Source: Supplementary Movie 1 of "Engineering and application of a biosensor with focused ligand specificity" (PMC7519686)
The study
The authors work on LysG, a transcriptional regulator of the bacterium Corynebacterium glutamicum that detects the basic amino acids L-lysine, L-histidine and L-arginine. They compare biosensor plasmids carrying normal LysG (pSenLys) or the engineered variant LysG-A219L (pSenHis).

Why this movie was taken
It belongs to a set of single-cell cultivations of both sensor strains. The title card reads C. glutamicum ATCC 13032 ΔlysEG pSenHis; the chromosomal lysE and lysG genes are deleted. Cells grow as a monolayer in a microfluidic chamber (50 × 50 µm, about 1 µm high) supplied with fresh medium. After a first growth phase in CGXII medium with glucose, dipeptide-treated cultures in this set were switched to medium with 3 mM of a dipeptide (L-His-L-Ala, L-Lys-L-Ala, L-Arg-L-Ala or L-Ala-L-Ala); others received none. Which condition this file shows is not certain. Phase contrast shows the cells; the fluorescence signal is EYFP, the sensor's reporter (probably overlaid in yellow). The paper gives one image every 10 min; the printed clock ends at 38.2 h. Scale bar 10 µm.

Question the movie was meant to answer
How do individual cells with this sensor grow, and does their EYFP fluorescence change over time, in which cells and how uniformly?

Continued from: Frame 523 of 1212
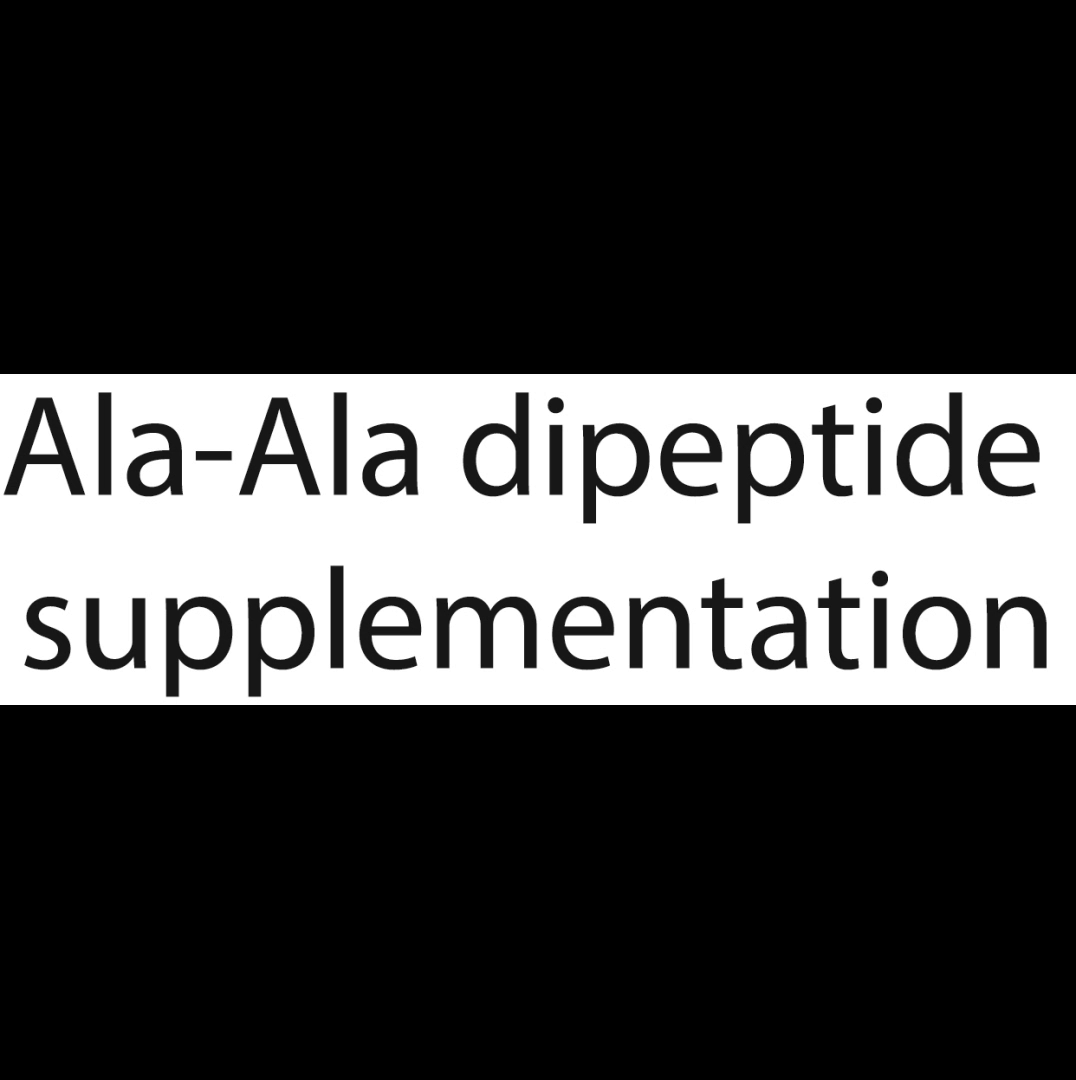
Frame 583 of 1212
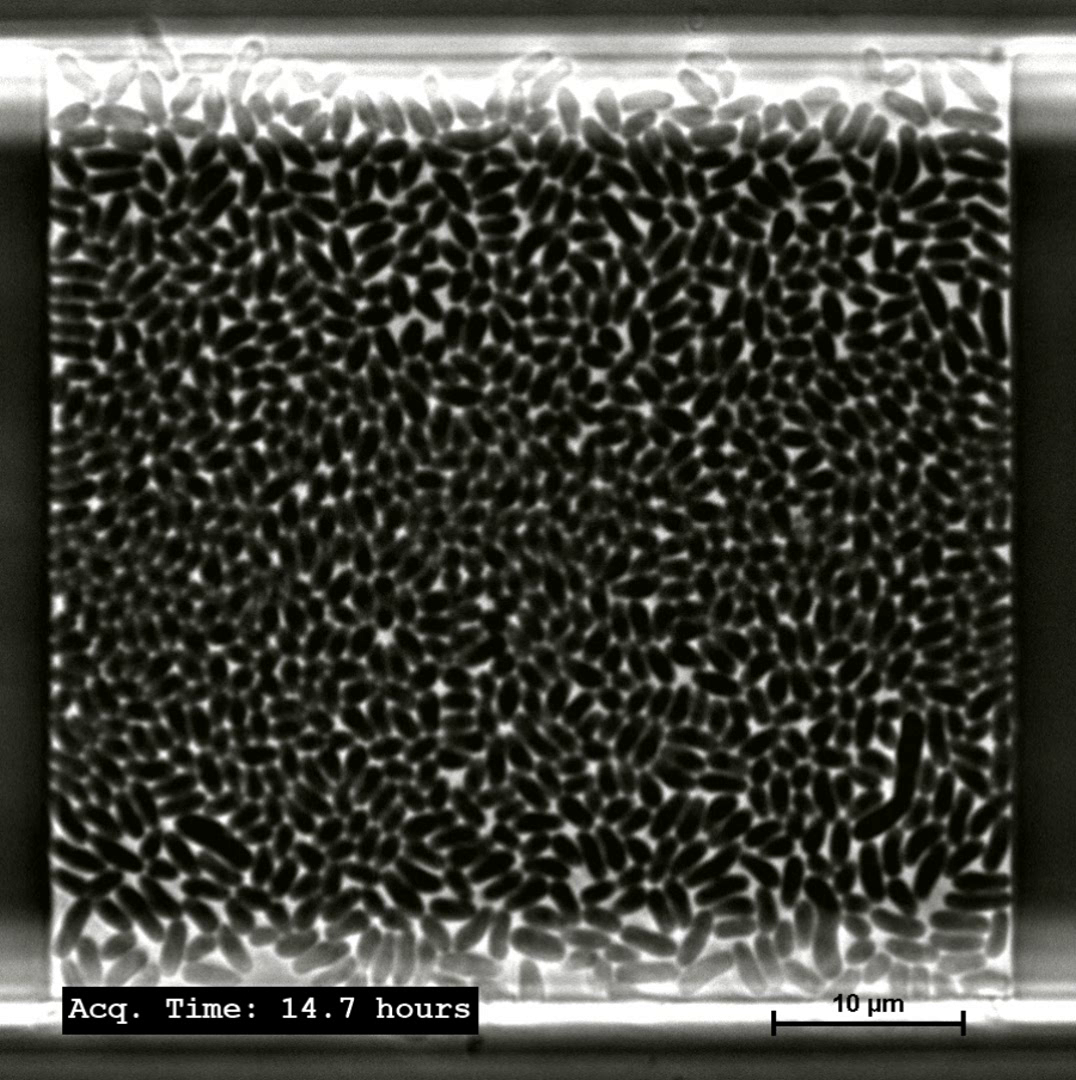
The cells are at time zero of the Ala-Ala phase: the clock still reads 14.7 h and every cell lies where it did at the end of the growth phase, so no biological time has passed and no response can be expected yet. The population enters the switch as the same full sheet, with nearly round cells in the middle, longer rods toward both entrances, and the bent cell of about 7 µm and its shorter, straighter counterpart still in place. Median cell length is about 1.5 µm in the middle against nearly 1.8 µm near the entrances. EYFP is undetectable throughout, so LysG-A219L starts without visible activation.

This layout shapes how the test should be read. Cells at the entrances will probably meet the dipeptide first and, if they grow faster, dilute EYFP more. Inner cells may receive less peptide but would keep any reporter they make for longer.

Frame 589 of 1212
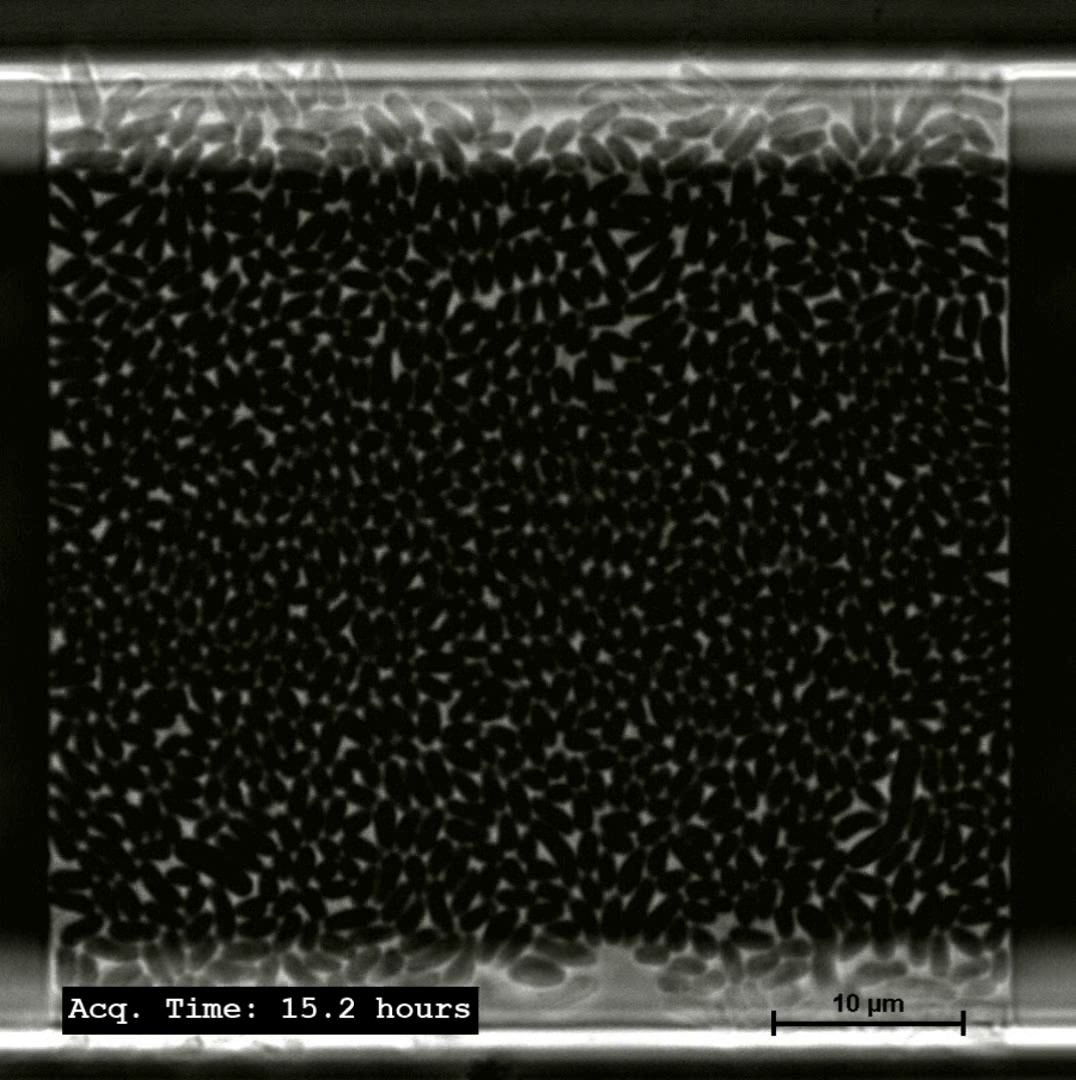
The cells have had about 0.5 h since the labelled start of the Ala-Ala phase, and no clear EYFP has appeared in the sheet or at either entrance. This is expected but weak evidence: even a true inducer would need uptake, peptide cleavage, *eyfp* expression and fluorophore maturation, which commonly takes tens of minutes. The whole view, walls and medium included, is dimmer, so the darker cells do not report a physiological change.

The sheet keeps turning over: neighbours have changed position and orientation within about a third of the earlier doubling time, and a small pocket has opened at one entrance, probably where rods were pushed or washed out. The middle cells remain short, so Ala-Ala has not yet visibly erased the probable nutrient gradient. The bent giant and its straighter counterpart keep their shape and place relative to the chamber, which further supports growth arrest and wedging.

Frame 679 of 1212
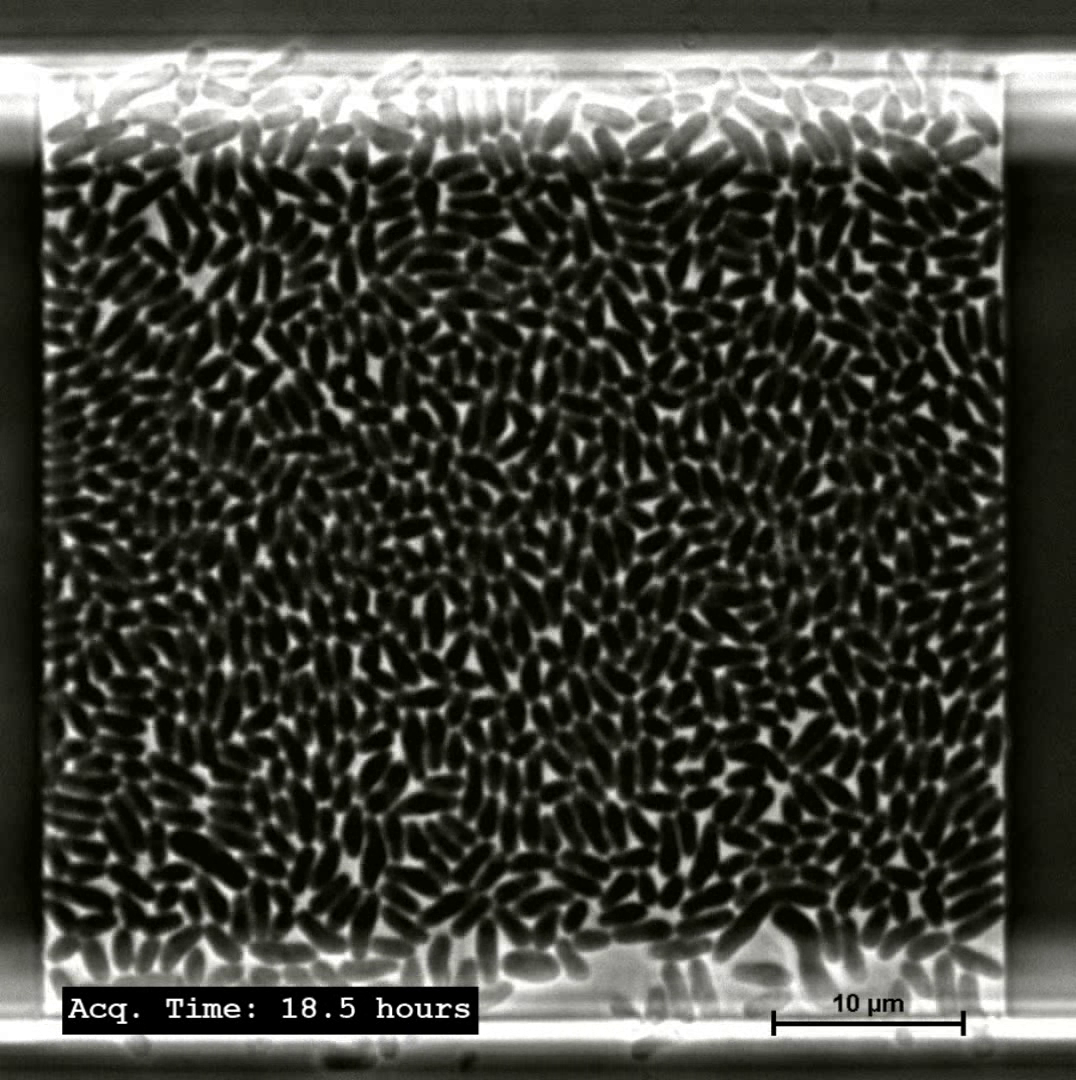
The inner cells have lengthened since the switch, so the band of nearly round cells has faded. By 18.5 h the median mid-chamber cell is about 1.6 µm long, up from just under 1.5 µm, and no longer differs clearly from cells toward the entrances. Cells between 15.2 and 18.2 h are too dark to measure, but the views before and after that span have similar contrast, so brightness alone does not explain the change. Faster growth usually makes *C. glutamicum* longer, so inner cells probably receive more usable nutrient. Alanine from Ala-Ala, feeding protein synthesis or pyruvate, could contribute, but so could a change in medium flow.

Still no cell shows clear EYFP, 3.8 h into Ala-Ala. That leaves ample time for uptake, cleavage, expression and maturation, so peptide supply alone probably does not activate LysG-A219L, though growth would dilute a weak signal.

The straighter oversized cell remains in place, but the bent giant comes loose. It tilts at about 16.9 h and slides toward the nearby entrance, where by 18.5 h a long cell, probably the same one, arches against another thick, bent cell that has sat there since before the switch. The growing sheet can evidently dislodge even a cell that had held its place for hours.

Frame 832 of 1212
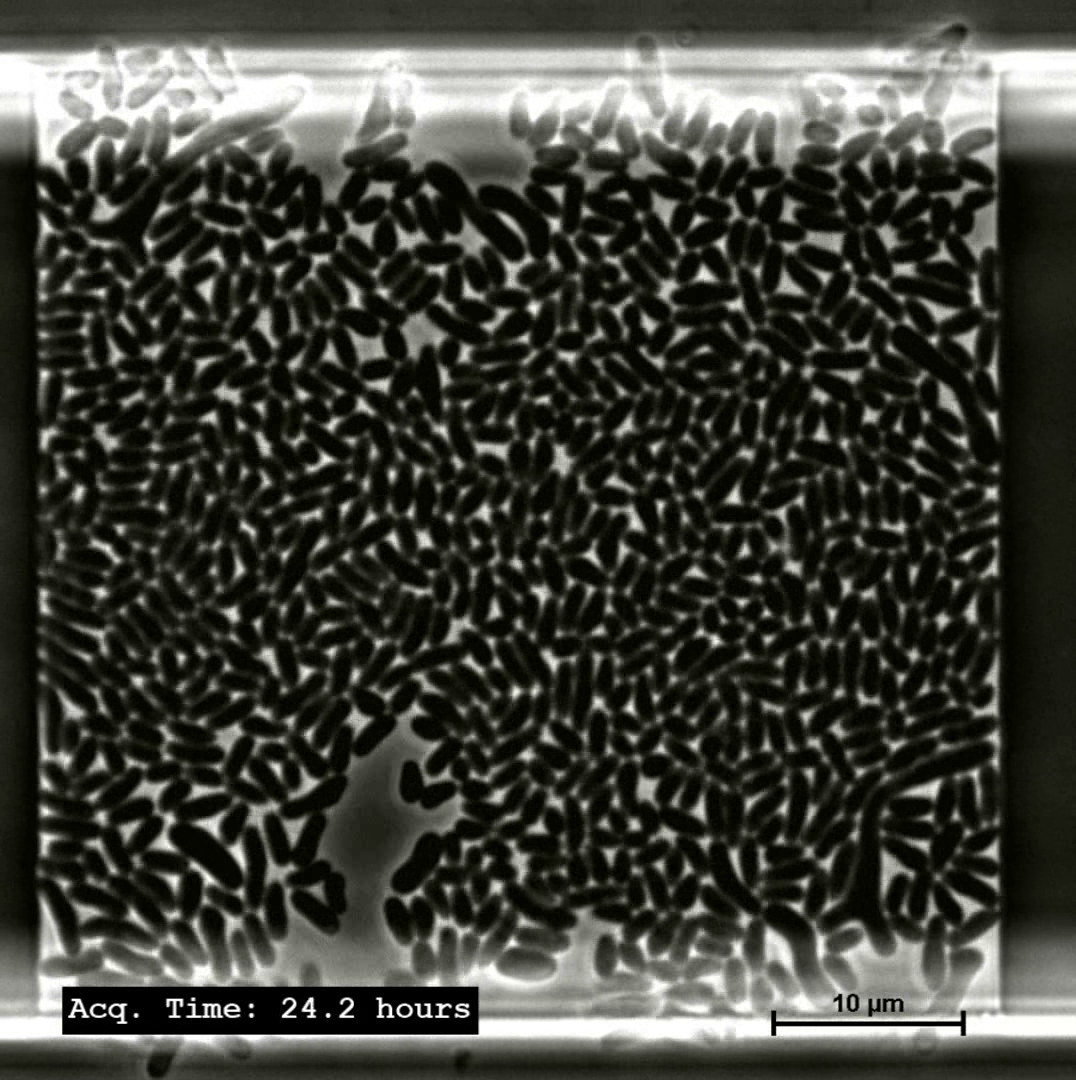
A few cells now keep growing without completing division, while most of the sheet still divides into short rods. Near one entrance a single rod is already about 5.5 µm long at 18.9 h and nearly 8 µm at 19.9 h, and from about 22.5 h its thick lower end splits into two short prongs. Other unusually long, thick cells appear near the opposite entrance and along a side wall, and by 24.2 h some exceed 10 µm and a second one is forked. *C. glutamicum* inserts wall at its poles, so in other work a blocked septum lets the cell elongate and set up extra growth poles, giving branches. The trigger is unknown; a spontaneous DNA-damage (SOS) response or prophage activity is possible, and overlapping cells could mimic a fork. The straighter oversized cell, by contrast, has held its length and place, supporting true arrest.

The sheet also loosens: pockets open and close within 20-40 min at both entrances from about 22 h, one more than 10 µm deep. Their cells were probably washed or pushed out, though lysis cannot be excluded.

At 9.5 h into Ala-Ala, no cell, filaments included, shows clear EYFP, strengthening the case that LysG-A219L ignores this peptide.

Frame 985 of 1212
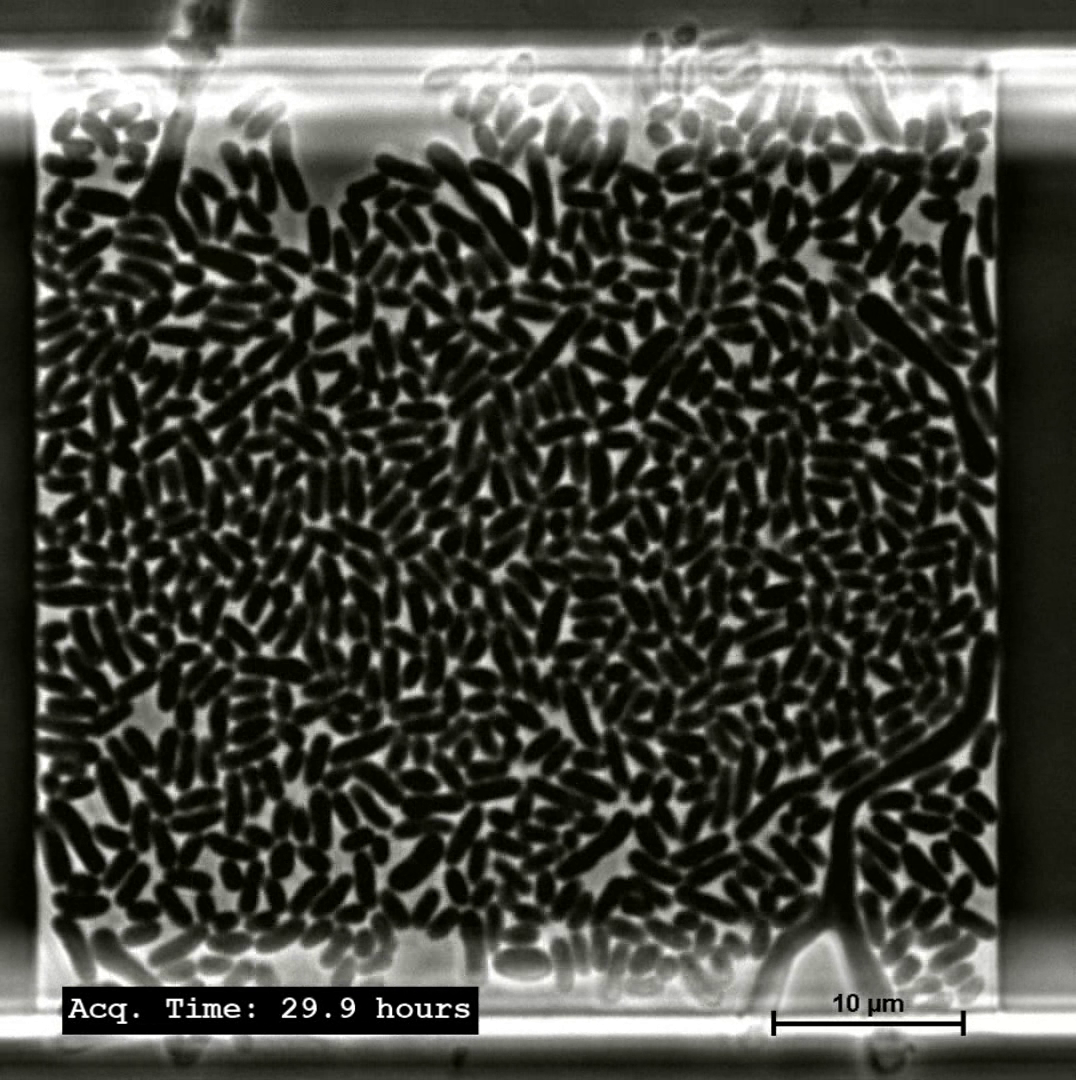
The filamentous cells keep growing at their tips, and the fork near one entrance now looks like true branching. That weakens my overlap alternative: its two short prongs lengthen from one shared stem into legs of about 5-6 µm, while its far arm reaches the side wall and bends along it. Each tip gains roughly 1 µm per hour, close to the pole growth expected in a normal dividing rod. Wall synthesis therefore seems largely intact while septation is delayed. In other work DivIVA directs such apical growth, and probably marks the extra poles here.

The second forked cell shows that septation is not abolished. It stays anchored while its outer arm swings in the channel, but one inner arm bends sharply at about 28.9 h and by 29.9 h ends in a thick piece set off by a notch, as expected when a septum forms and snaps.

The large pocket closes by 24.9 h, too fast for regrowth alone, so pressure from the growing sheet probably pushed neighbours in. Later gaps also come and go as dividing rods replace cells lost at the entrances.

After about 15 h with Ala-Ala, neither rods nor filaments show clear EYFP. Even cells that do not split their contents between daughters remain dark, as expected without LysG-A219L activation.

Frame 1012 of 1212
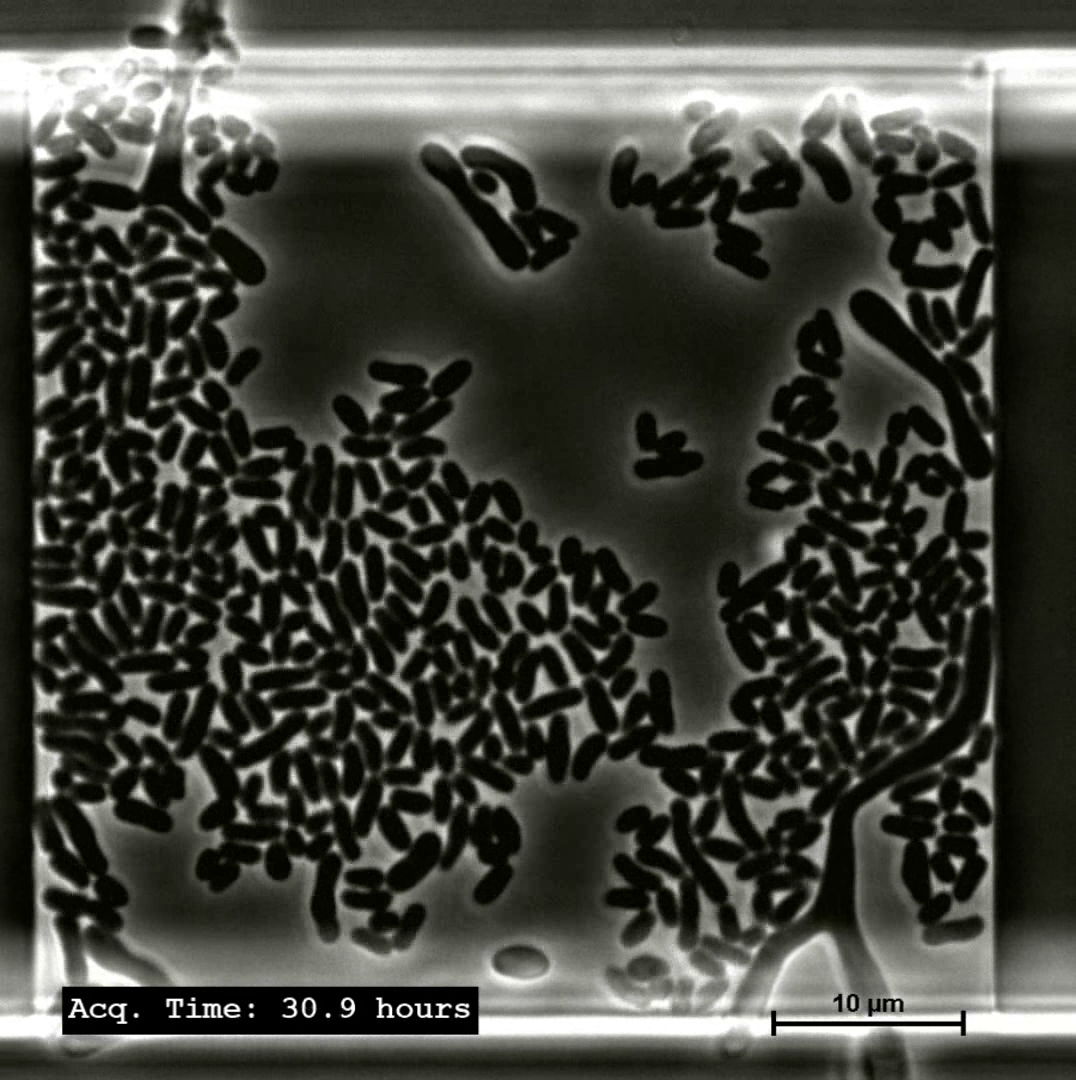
The packed sheet fails mechanically: between 30.2 and 30.5 h about a third of the occupied area empties, opening a wide void inward from one entrance and smaller gaps at the other. That is about a fifth of the early doubling time, and the space holds no ghosts or debris, so washout is far likelier than mass lysis. Clumped material lies in the channel outside the first entrance at 30.2 h and most is gone by 30.5 h. The cells also rearranged unusually little between 29.9 and 30.2 h, so a clump probably slowed the flow and then released as a surge.

The large cells resist. The branched filament, the thick wall-side cell and the long pair hold their places, which supports wedging between floor and roof, and small rods remain clustered beside some of them. The thick end piece of the second forked cell is now clearly set off by a notch.

Islands of rods now exposed to open medium still show no EYFP after 16 h with Ala-Ala, so neither relief from crowding nor better access visibly activates LysG-A219L so far. Only that thick end piece has a trace of EYFP-like signal, close to the detection limit.

